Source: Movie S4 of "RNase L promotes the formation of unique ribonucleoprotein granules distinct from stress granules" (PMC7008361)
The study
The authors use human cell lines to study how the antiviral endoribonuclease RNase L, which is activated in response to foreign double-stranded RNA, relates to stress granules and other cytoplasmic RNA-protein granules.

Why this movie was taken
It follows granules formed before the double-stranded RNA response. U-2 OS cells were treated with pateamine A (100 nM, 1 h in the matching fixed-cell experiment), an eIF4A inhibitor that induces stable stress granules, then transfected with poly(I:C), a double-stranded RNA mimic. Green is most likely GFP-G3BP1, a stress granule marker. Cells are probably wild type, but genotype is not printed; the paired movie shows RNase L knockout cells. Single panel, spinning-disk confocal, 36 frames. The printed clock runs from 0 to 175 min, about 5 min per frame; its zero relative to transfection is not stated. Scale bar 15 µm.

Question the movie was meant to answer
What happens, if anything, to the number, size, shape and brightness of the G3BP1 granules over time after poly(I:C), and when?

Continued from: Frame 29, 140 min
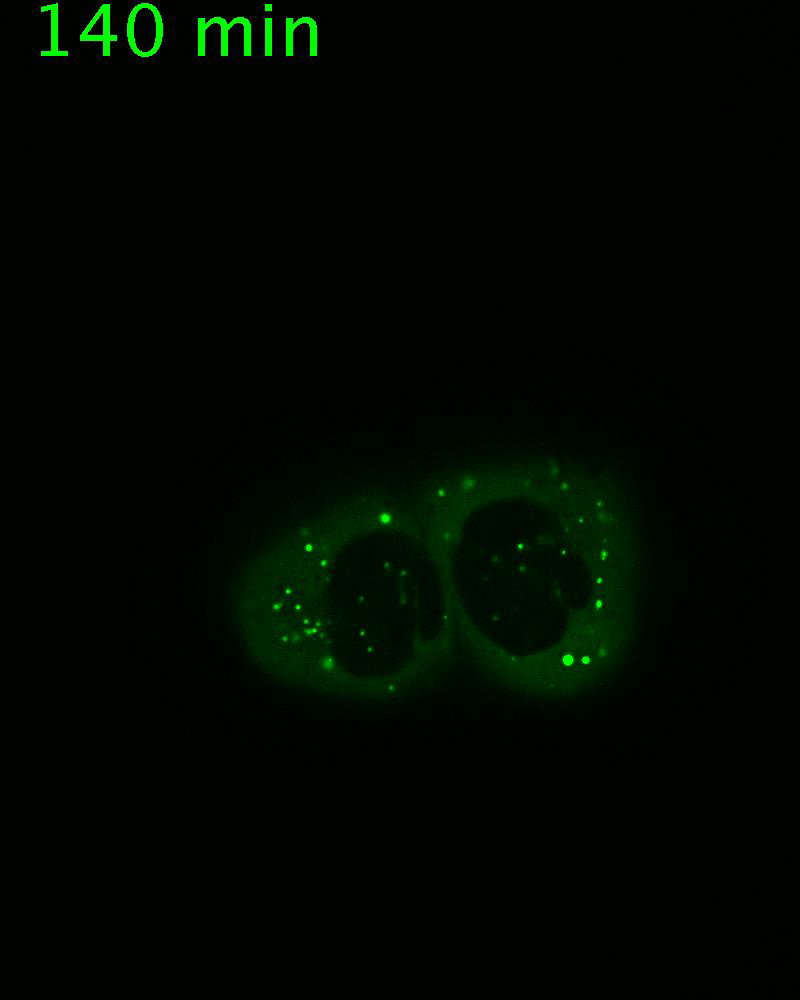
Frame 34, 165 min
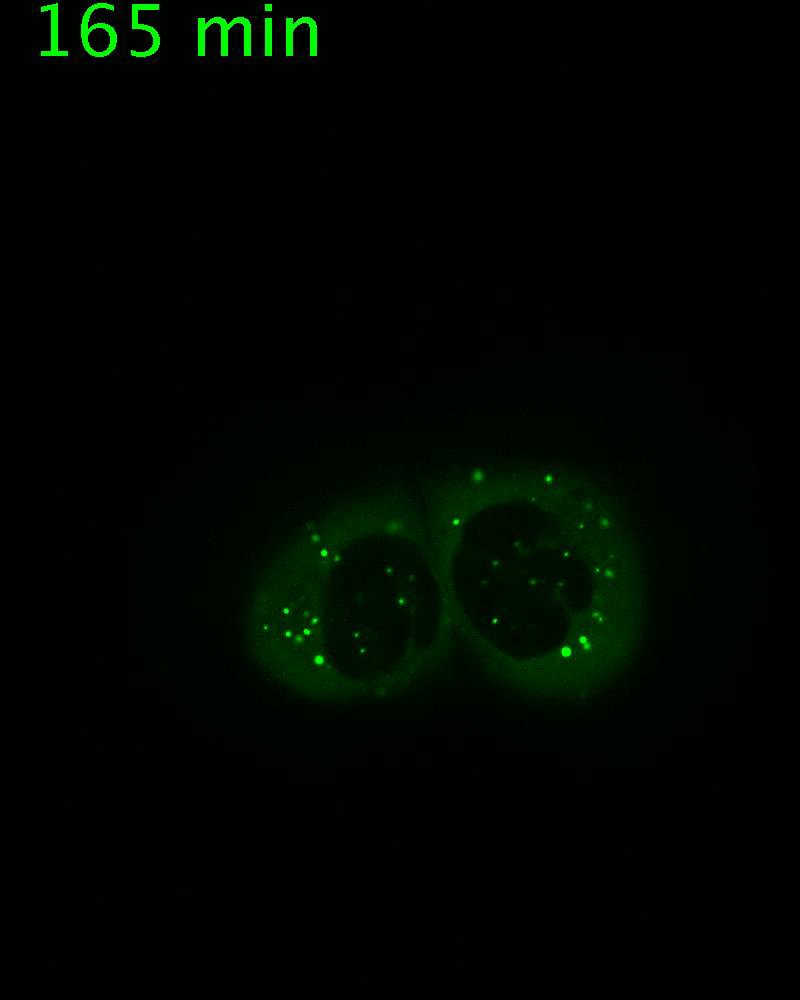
The cells hold the plateau, with a few compact G3BP1 granules, many fine puncta and a dispersed pool that stays high. The right cell's largest granule shrinks little, if at all. It softens at 150 min but is sharp again at 155 min, so it had left focus. With pool and remnants both steady, net release of G3BP1 has probably almost stopped. The granules do not regrow either, as expected if the mRNA able to rebuild them has been lost, although RNA is not imaged.

The soft body below the left nucleus is compact and bright by 165 min, so loss of focus explains much of its earlier softness. The granule above that nucleus becomes a faint, broad blur; defocus is likely, but some dissolution is possible.

Contact still does not produce a clear merger. The largest granule sits beside two neighbours at 160 min and stays separate, while those two touch at 165 min without merging. Fewer mergers could reflect stiffer remnants or simply smaller, fewer granules; these frames cannot decide.

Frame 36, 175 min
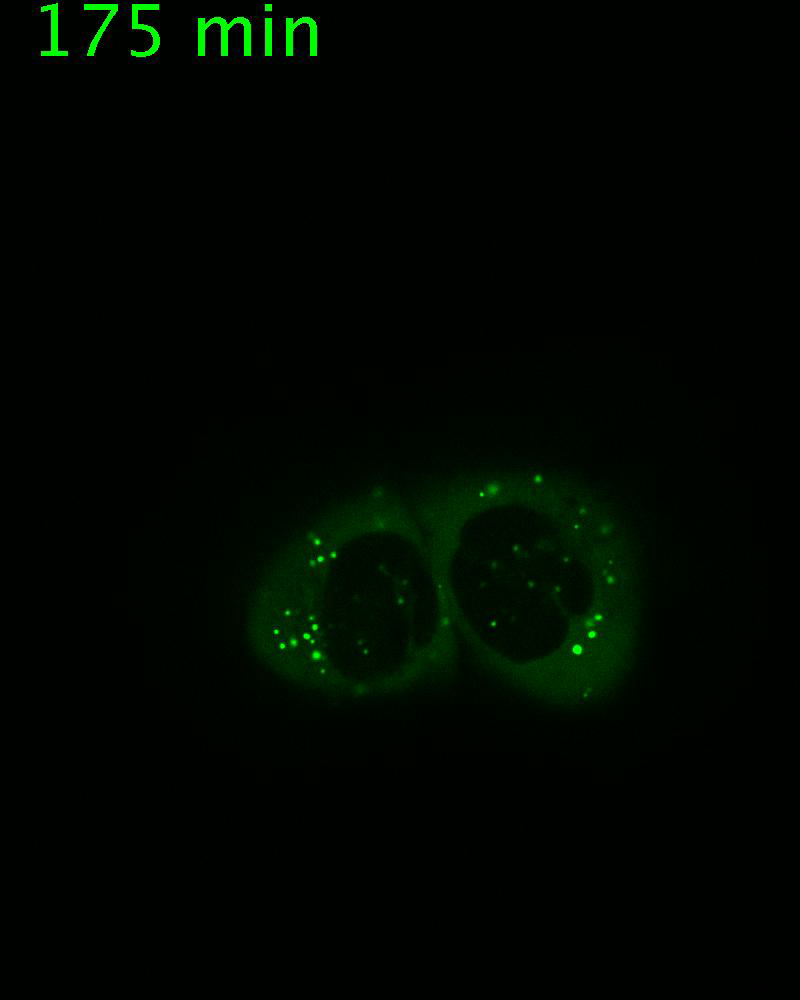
The cells end on the plateau, still unable to rebuild large granules: the dispersed G3BP1 pool stays high, and compact remnants and fine puncta persist in both. The right cell's largest granule holds nearly the same size. Its two touching neighbours are indistinct at 170 min, and separate granules lie there at 175 min, so loss of focus and movement hide whether that pair fused or parted. The bright granule below the left nucleus softens, then partly sharpens, again suggesting a change in depth. The body above that nucleus stays faint, so its fate remains open.

Overall, the granules fused and rounded for over an hour, lost much of their G3BP1 between about 75 and 115 min, then nearly stopped shrinking. A delay followed by gradual shrinkage fits RNase L activation and loss of bridging mRNA, with G3BP1 released rather than destroyed. In the paired movie, probably RNase L knockout cells on the same clock, the large granules persist to 175 min without shrinking. That supports a cause requiring RNase L, if the genotypes are as inferred, and argues against spontaneous dissolution. RNA is not imaged, so loss of the bridging mRNA itself remains an inference.

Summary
Pateamine A blocks eIF4A, stalling translation initiation so that exposed mRNAs condense with G3BP1. From 0 to about 70 min, the two cells' granules behaved as viscous condensates, fusing and rounding over 5–10 min. The dispersed G3BP1 pool faded meanwhile, by about a quarter in the right cell and more in the left; net recruitment into granules is one explanation. Then both cells reversed: granules shrank from 75 min in the left cell and 80 min in the right, and the dispersed pool brightened within about 5 min of each onset. Shrinkage was mostly round and gradual, continuing to about 115–125 min, then slowed to a plateau of compact remnants and fine puncta lasting to 175 min. Because mergers had continued until just before dissolution, molecules probably left a network that could still flow. In other work, double-stranded RNA drives OAS enzymes to make 2-5A, which activates RNase L, and this disassembles preformed stress granules [PMC11234502], leaving small RNase L-dependent bodies [PMC9058542]. Cleavage of bridging mRNA would weaken the network and release G3BP1. That fits the delay and shrinkage, and the paired movie, probably of RNase L knockout cells, keeps its granules throughout; but RNA and RNase L are not imaged.

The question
The granules mostly disassembled, in both cells. Through 70 min they stayed large and bright; visible fusions merged small granules into large ones and drove much of the rounding, while the number of granules at least 1.5 µm wide held at about 12–13. Between about 75 and 115 min, large granules disappeared or shrank, leaving about four that wide, and the dispersed pool rose. The right cell's largest fell from roughly 3.7 µm at 70 min to about 2.1 µm at 115 min; its probable remnant is about 1.6 µm at 175 min. Survivors were mostly round, and many were dimmer. The 70, 90, 115 and 175 min frames show this best. The movie answers what happened and when clearly, though focus changes and saturation limit exact counts and brightness. It does not by itself answer why. In the paired movie, over 50 granules at least 1.5 µm wide are present at both 0 and 175 min, which points to RNase L if the genotypes are as inferred. Clock zero relative to transfection is unstated.

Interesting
1. The dispersed G3BP1 pool dims from 0 to about 60–70 min, then recovers. Granules may still have been recruiting G3BP1 before dissolving; recovery argues against bleaching alone, and in the paired movie the pool only fades slowly. High confidence in the change, moderate in the cause, since focal plane and saturation matter. Test: whole-volume quantification with a pateamine A-only control.

2. Spots within the nuclear outlines are prominent at 70 min but smaller and fainter at 115 and 175 min. If truly nuclear, they may depend on RNA or on exchange with cytoplasmic G3BP1. Moderate confidence in the change, low in the cause. Test: z-stacks with nuclear envelope and nucleolar markers, in wild-type and RNase L knockout cells.

3. A groove opens in the left nucleus, from a small notch at 70–75 min to a clear cleft by 90 min, and the right nucleus's indentation deepens over the same period; both persist at 175 min. The timing matches granule dissolution. Stress may alter nuclear or cytoskeletal tension, or the plane may have shifted to expose existing folds. Low confidence in the cause. Test: lamin imaging in three dimensions, with poly(I:C) and pateamine A applied separately and together.

